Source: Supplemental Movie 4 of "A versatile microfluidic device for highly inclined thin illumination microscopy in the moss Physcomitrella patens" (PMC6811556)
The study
The authors culture moss protonema (filaments of tip-growing cells) in shallow PDMS microchannels on glass, and test whether the device suits high-resolution live imaging and the supply and removal of compounds by perfusion.

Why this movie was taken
It is part of the tests of liquid exchange in channels containing living plants. Here protonema had been cultured in the device for 6 days; the authors' routine washout protocol uses 2-3 days. The cells express GFP-tubulin. The fluorescent dye AlexaFluor 488 (0.5 µM in these tests) in the medium reports where the liquid carries dye; dye and GFP appear together in one greyscale image. A syringe pump draws liquid through the channel (protocol rate 10 µL/min) for washout; the exact moment of the liquid switch is not marked. Yellow lines mark the channel wall and a supporting pillar. Single panel, epifluorescence, single focal plane, one frame every 3 s, clock 00:00 to 04:57 min:sec. Scale bar 100 µm.

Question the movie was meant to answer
How does the dye signal change over time, and where in the channel, during perfusion with these cells present?

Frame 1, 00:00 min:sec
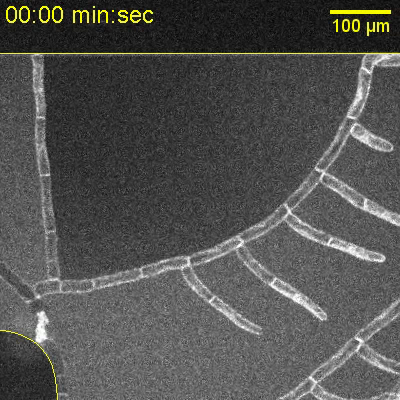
Moss protonema grows as files of cells joined end to end. Tip cells elongate and divide, and cells behind them start side branches near their cross walls, as along the outer side of the curved filament here. The upright filament also joins the curved one beside a cross wall, so it is probably another side branch, on the opposite side. GFP-tubulin marks the living cytoplasm, a thin layer at the cell edges around what are probably large vacuoles. It is brighter in several branch tip cells, probably because they are richer in cytoplasm. AlexaFluor 488 is hydrophilic and generally crosses intact membranes poorly, so its signal between filaments should report the medium. The experiment asks whether perfusion exchanges that medium evenly once plants occupy the channel.

At this moment it is not even. Dyed medium bathes the side branches, the area around the pillar and the far side of the upright filament. The pocket enclosed by the two filaments and the channel wall is darker, but not dye-free: it is brighter than the PDMS throughout, darkest at the upper left, and in its upper right corner almost matches the medium just outside. The signal steps sharply at the upright and lower curved cells, about 18 µm wide, which probably nearly span the channel height and act as a dam. One frame cannot show whether dye is arriving or leaving.

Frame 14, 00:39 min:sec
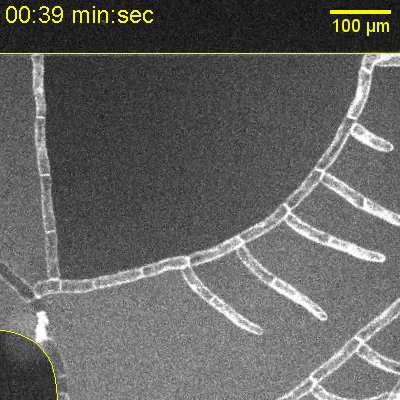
The distribution of dye has not visibly changed: open medium, pocket and cells have all brightened by roughly a fifth to a third, and the dye-free PDMS by nearly a fifth. That shared rise is probably mostly a change in illumination, so it does not show that more dye is arriving. The open channel may already have been near its plateau at the start.

The enclosed pocket still lags. It keeps its gradient, from nearly as bright as the outside medium in the upper right corner to dark at the upper left, and its boundary remains sharp at the lower curved and upright cells. That supports these cells acting as a dam, with an easier route for dye near the channel wall at the upper right; glare from the brighter medium outside could add to the signal just inside the filament.

Branch cells brighten by about as much as everything else, so neither new GFP-tubulin, which 39 s would hardly allow, nor dye entry into the cytoplasm is needed to explain it. Filaments hold their positions, with no resolvable tip growth, as expected at typical rates of micrometres per hour.

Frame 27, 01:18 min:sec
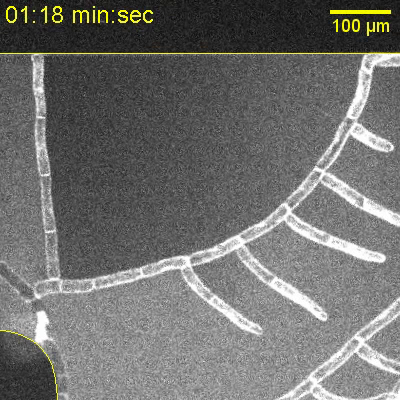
Dye is entering the enclosed pocket, mostly from its right side. The medium just inside the upper part of the curved filament brightens by about a fifth, more than the tenth or so shared by open medium and PDMS, so the step across those cells is nearly gone, and the signal fades leftward to a still-dark zone along the upright filament. Dye probably seeps past the curved filament or through a gap near the channel wall, then spreads mainly by diffusion: a small dye typically diffuses a couple of hundred micrometres in a minute, so crossing this pocket, about 500 µm wide, should take several minutes. Glare now looks less likely as the main cause, because the pocket's lower left gains least although it borders some of the brightest medium. The upright and lower cells therefore seal better than those at the upper right.

Medium outside brightens only in proportion to the PDMS, so its dye content is probably at or near a plateau. Branch tip cells brighten no more than the medium around them, so the movie gives no sign of uptake. Filaments neither shift nor visibly grow.

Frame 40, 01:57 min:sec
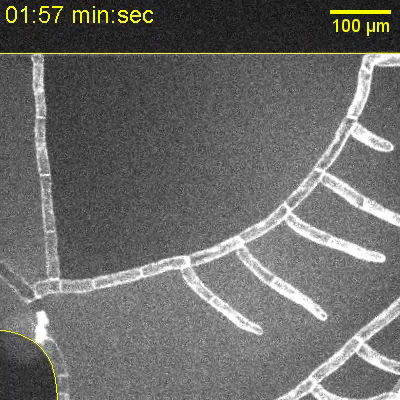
The perfusion has switched from delivering dye to removing it. The open medium holds its plateau until about 01:36, then dims around the side branches, near the pillar and left of the upright filament, losing about a quarter of its dye signal by 01:57. The onset is within a few seconds everywhere in the open channel, so the direction from which dye-free liquid comes cannot be read. The gaps at the branch bases follow late, especially between the second and third and the fourth and fifth branches from the top, where flow is probably weaker.

The enclosed pocket follows only at its upper right corner, which has started to dim, about as the medium just across the filament does. That corner therefore exchanges almost as readily as the open channel. The rest of the pocket keeps its dye, and the band along the middle of the curved filament still brightens slightly, so medium there now matches or exceeds that outside. The left side remains dark. The same cells that slowed dye entry should now slow its escape, while dye inside keeps spreading down its gradient toward the upright filament.

Branch cells stay bright as the medium around them dims, which fits mostly GFP-tubulin signal; dye retained in or on the cells is not excluded. The filaments stay in place despite the exchange.

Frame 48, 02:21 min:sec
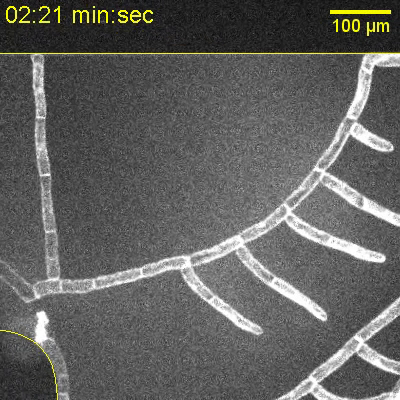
Washout continues in the open channel while most of the pocket keeps its dye, so the gradient across the middle of the curved filament has reversed. Medium around the pillar, below the branches and left of the upright filament dims further and by about 02:15 has lost half its dye signal, some 40 s after washout began. The upper right corner of the pocket dims too, staying only a little brighter than the medium just outside. The brightest medium in the pocket is the band along the curved filament between the second and fourth branches, now brighter than most of the open channel. Dye there must leave by slow seepage or diffusion past the cells or by way of that corner. The step across the upright filament has almost vanished, mainly because the outside lost dye.

Medium near the branch bases stays brighter than open medium, probably because neighbouring branches shelter it from flow; dye leaking from the pocket or cell glare could contribute.

The short filament next to the pillar, at the foot of the upright one, had looked darker than the dyed medium, but now stands out brighter than its surroundings. Its own signal has hardly changed, so those cells probably excluded most of the dye, leaving weak GFP-tubulin signal visible. Side-branch cells stay bright, again favouring GFP over free dye.

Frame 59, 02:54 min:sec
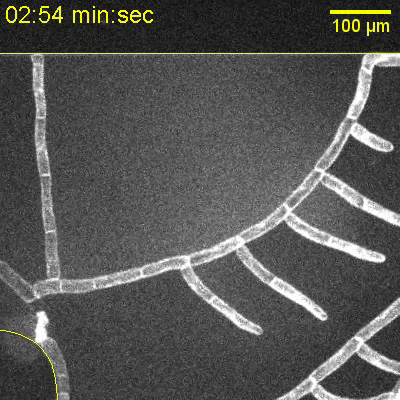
Washout of the open channel is slowing, while the pocket loses dye only from one side. Medium below the branches, near the pillar and left of the upright filament falls further, losing roughly half of what dye signal it still had. In the pocket the upper right corner, next to the channel wall, dims clearly and the dim zone starts to spread inward, whereas the lower middle and left hold steady. That corner is where dye got in first, so the leaky route there now probably serves for its escape. Dye level across the upright filament evened out at about 02:30, and the left of the pocket is now brighter than the medium beyond. Exchange past these cells is therefore much slower than flow in the open channel.

Between the branches, clearance is uneven. The outer parts of the gaps are dark, but their bases still hold some dye, most between the second and third branches from the top and next most between the fourth and fifth. Shelter by branches explains delay at all the bases; the stronger glow between the second and third lies beside some of the brightest medium in the pocket, so dye may also leak into it from there.

The filament next to the pillar now clearly outshines its medium, strengthening the case for weak GFP-tubulin in cells that largely excluded dye. No filament moves or visibly grows.

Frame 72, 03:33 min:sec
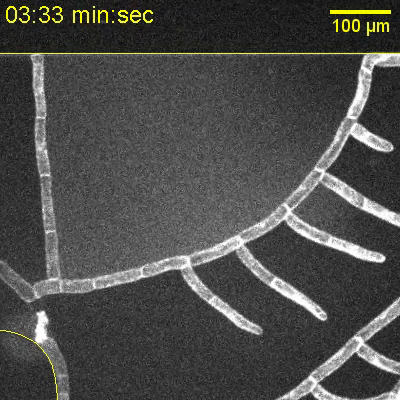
The pocket keeps losing dye at its upper right while it evens out elsewhere. The corner between the curved filament and the channel wall darkens to below the level of the left side, and the dim zone spreads inward. That is the side where dye first entered, so dye-free medium is probably seeping in, or dye diffusing out, by the same leaky route near the top of the curved filament.

The bright band along the middle of the curved filament fades by about a fifth, while the zone beside the upright filament stays about as bright or gains slightly, as expected if dye still diffuses leftward behind cells that seal well.

The open channel is close to its floor, having lost about nine-tenths of its dye signal by 03:15, some 100 s after washout began. The glow between the second and third branches weakens gradually but persists, so this gap is also clearing slowly; leakage from the pocket remains possible. Branch cells keep their GFP-tubulin signal, and no filament moves.

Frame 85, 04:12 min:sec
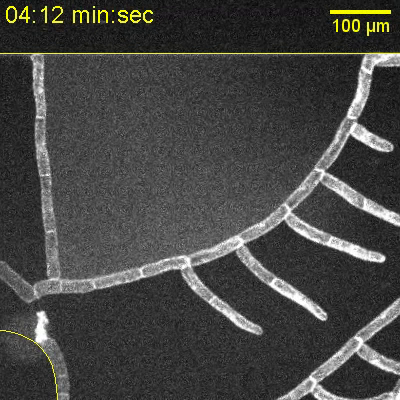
The pocket keeps clearing from its leaky upper right corner, in the same order as it filled: the places that received dye first lose it first. The dim zone spreads gradually down along the curved filament and inward, so the medium beside the second and third branch bases, among the brightest in the pocket earlier, has faded. The highest remaining dye now lies in the lower middle and left, farthest from that corner. Diffusion could carry the front this far in 39 s, but slow seepage of dye-free medium, pushing dye leftward, could contribute.

The zone beside the upright filament hardly changes, and the step to the cleared medium beyond it persists, so those cells still seal well.

The open channel is essentially at its floor. The glow between the second and third branches has weakened further as the adjacent pocket dimmed, which fits leakage from the pocket but equally slow flushing of that gap. GFP-tubulin in the cells persists, and no filament shifts.

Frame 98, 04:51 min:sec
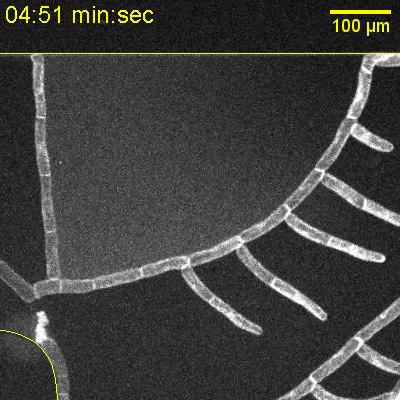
The pocket keeps clearing slowly and is still not empty more than three minutes after the open channel began to wash out. The dim zone spreads further from the leaky upper right corner, down along the curved filament past the third branch base and inward, so the lower middle fades too. Most remaining dye lies in the left and lower left, beside the cells that seal best. Because the fading is graded from that corner while the zone by the upright filament holds nearly steady, uniform photobleaching is an unlikely main cause. Diffusion and slow seepage still cannot be separated.

The open channel stays at its floor, and the glow between the second and third branches is now barely distinguishable from its surroundings.

Perfusion therefore removes half the dye from open medium in about 40 s and nine-tenths in about 100 s, but filaments grown for 6 days can enclose regions where both delivery and removal lag by minutes. Cells bounding this pocket probably face different medium on their two sides. They stay in place and keep their GFP-tubulin signal.

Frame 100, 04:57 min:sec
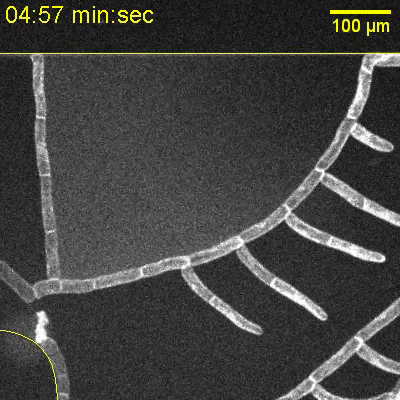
The system barely changes over these last 6 s, which is expected if dye leaves the pocket over minutes. The pocket still holds dye, graded from its darker upper right corner to the brighter lower middle and left, and the steps across the lower curved and upright filaments remain; in the corner itself, inside and outside are nearly equal. No further loss can be resolved, because the whole field, PDMS included, brightens slightly. The movie therefore ends before the pocket clears, so its full washout time is unknown, and diffusion and slow seepage remain unseparated.

The open channel stays at its floor.

The cells keep their positions and GFP-tubulin signal through the exchange, so the flow did not visibly displace them; five minutes is too short to judge growth or longer-term health.

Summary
Moss protonema grows as branching files of cells whose side walls face the medium. Over 6 days, a curved filament, an upright filament that is probably its own side branch, and the channel wall have enclosed a pocket about 500 µm wide, with cells that probably span most of the channel height acting as a leaky dam. At 00:00 AlexaFluor 488 already bathes the open channel, while the pocket holds less, graded from its upper right corner, nearly as bright as the medium outside, to dark at the upper left. Much of the brightening over the first 01:36 is shared by the dye-free PDMS, so it is probably illumination; the right and middle of the pocket gain beyond that, so dye enters there. From about 01:36 the open medium loses dye, half by about 02:15 and nine-tenths by about 03:15. The pocket's upper right corner dims almost with it, but the rest keeps its dye, so by 02:21 the gradient across the middle of the curved filament has reversed, and at about 02:30 that across the upright filament does too. The pocket then clears slowly from the upper right toward the left, in the order it filled, but still holds dye at 04:57. Diffusion, slow seepage or both could explain this. The cells stay in place, without resolvable growth, and GFP-tubulin keeps the branch tip cells bright throughout.

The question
The movie answers the question partly. Where exchange occurs is clear: open medium loses dye readily, whereas the filament-enclosed pocket lags in both directions, increasingly with distance from its upper right corner. Frames at 00:00 and 01:18 show delayed entry, 02:54 shows dye retained inside after much of the outside has cleared, and 04:12 and 04:57 show slow clearance from the upper right. The gaps at the branch bases also clear late, most of all between the second and third branches. In the authors' companion movie of a sparsely occupied channel (Supplemental Movie 3), open medium gains most of its dye within about 10 s and loses nine-tenths in a similar time, with only seconds of delay behind the pillar. Here even the open medium needs about 100 s, which fits the authors' point that excessive growth disturbs flow. Timing is still less complete: dye is present before the first frame, the switch is unmarked, and the movie ends before the pocket clears. The two channels may also differ in position and local flow, so the delay caused by cells cannot be quantified exactly.

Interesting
1. Five branches of the curved filament emerge toward the same outer side, whereas the upright filament leaves it on the opposite side and becomes a wall of the pocket. Light, medium composition or crowding might bias branching; chance or filament history could also explain it. The pattern is clear, its cause very uncertain. Time-lapse of many filaments with light and flow directions varied separately would test this.

2. The filament next to the pillar changes from darker to brighter than its medium, yet its own signal hardly changes while the medium falls by more than half. The cells' signals rise and fall about as much as the PDMS does. This favours cells that exclude dye and fill most of the channel height, leaving little dyed liquid above or below them; the sparse companion movie shows the same reversal of contrast. I am fairly sure that no large amount of dye entered, less sure about small amounts on walls. Imaging unlabelled moss, or using a spectrally separate dye with confocal sections, would test it.

3. The upright and lower curved cells seal well, whereas the upper right corner follows the open medium with a lag of only about 10 s. Cells may press differently against roof and floor, or a gap may lie where the filament bends along the wall. The asymmetry is well supported, its cause a guess. Three-dimensional imaging of cells and channel, with tracer beads, would locate the leak.

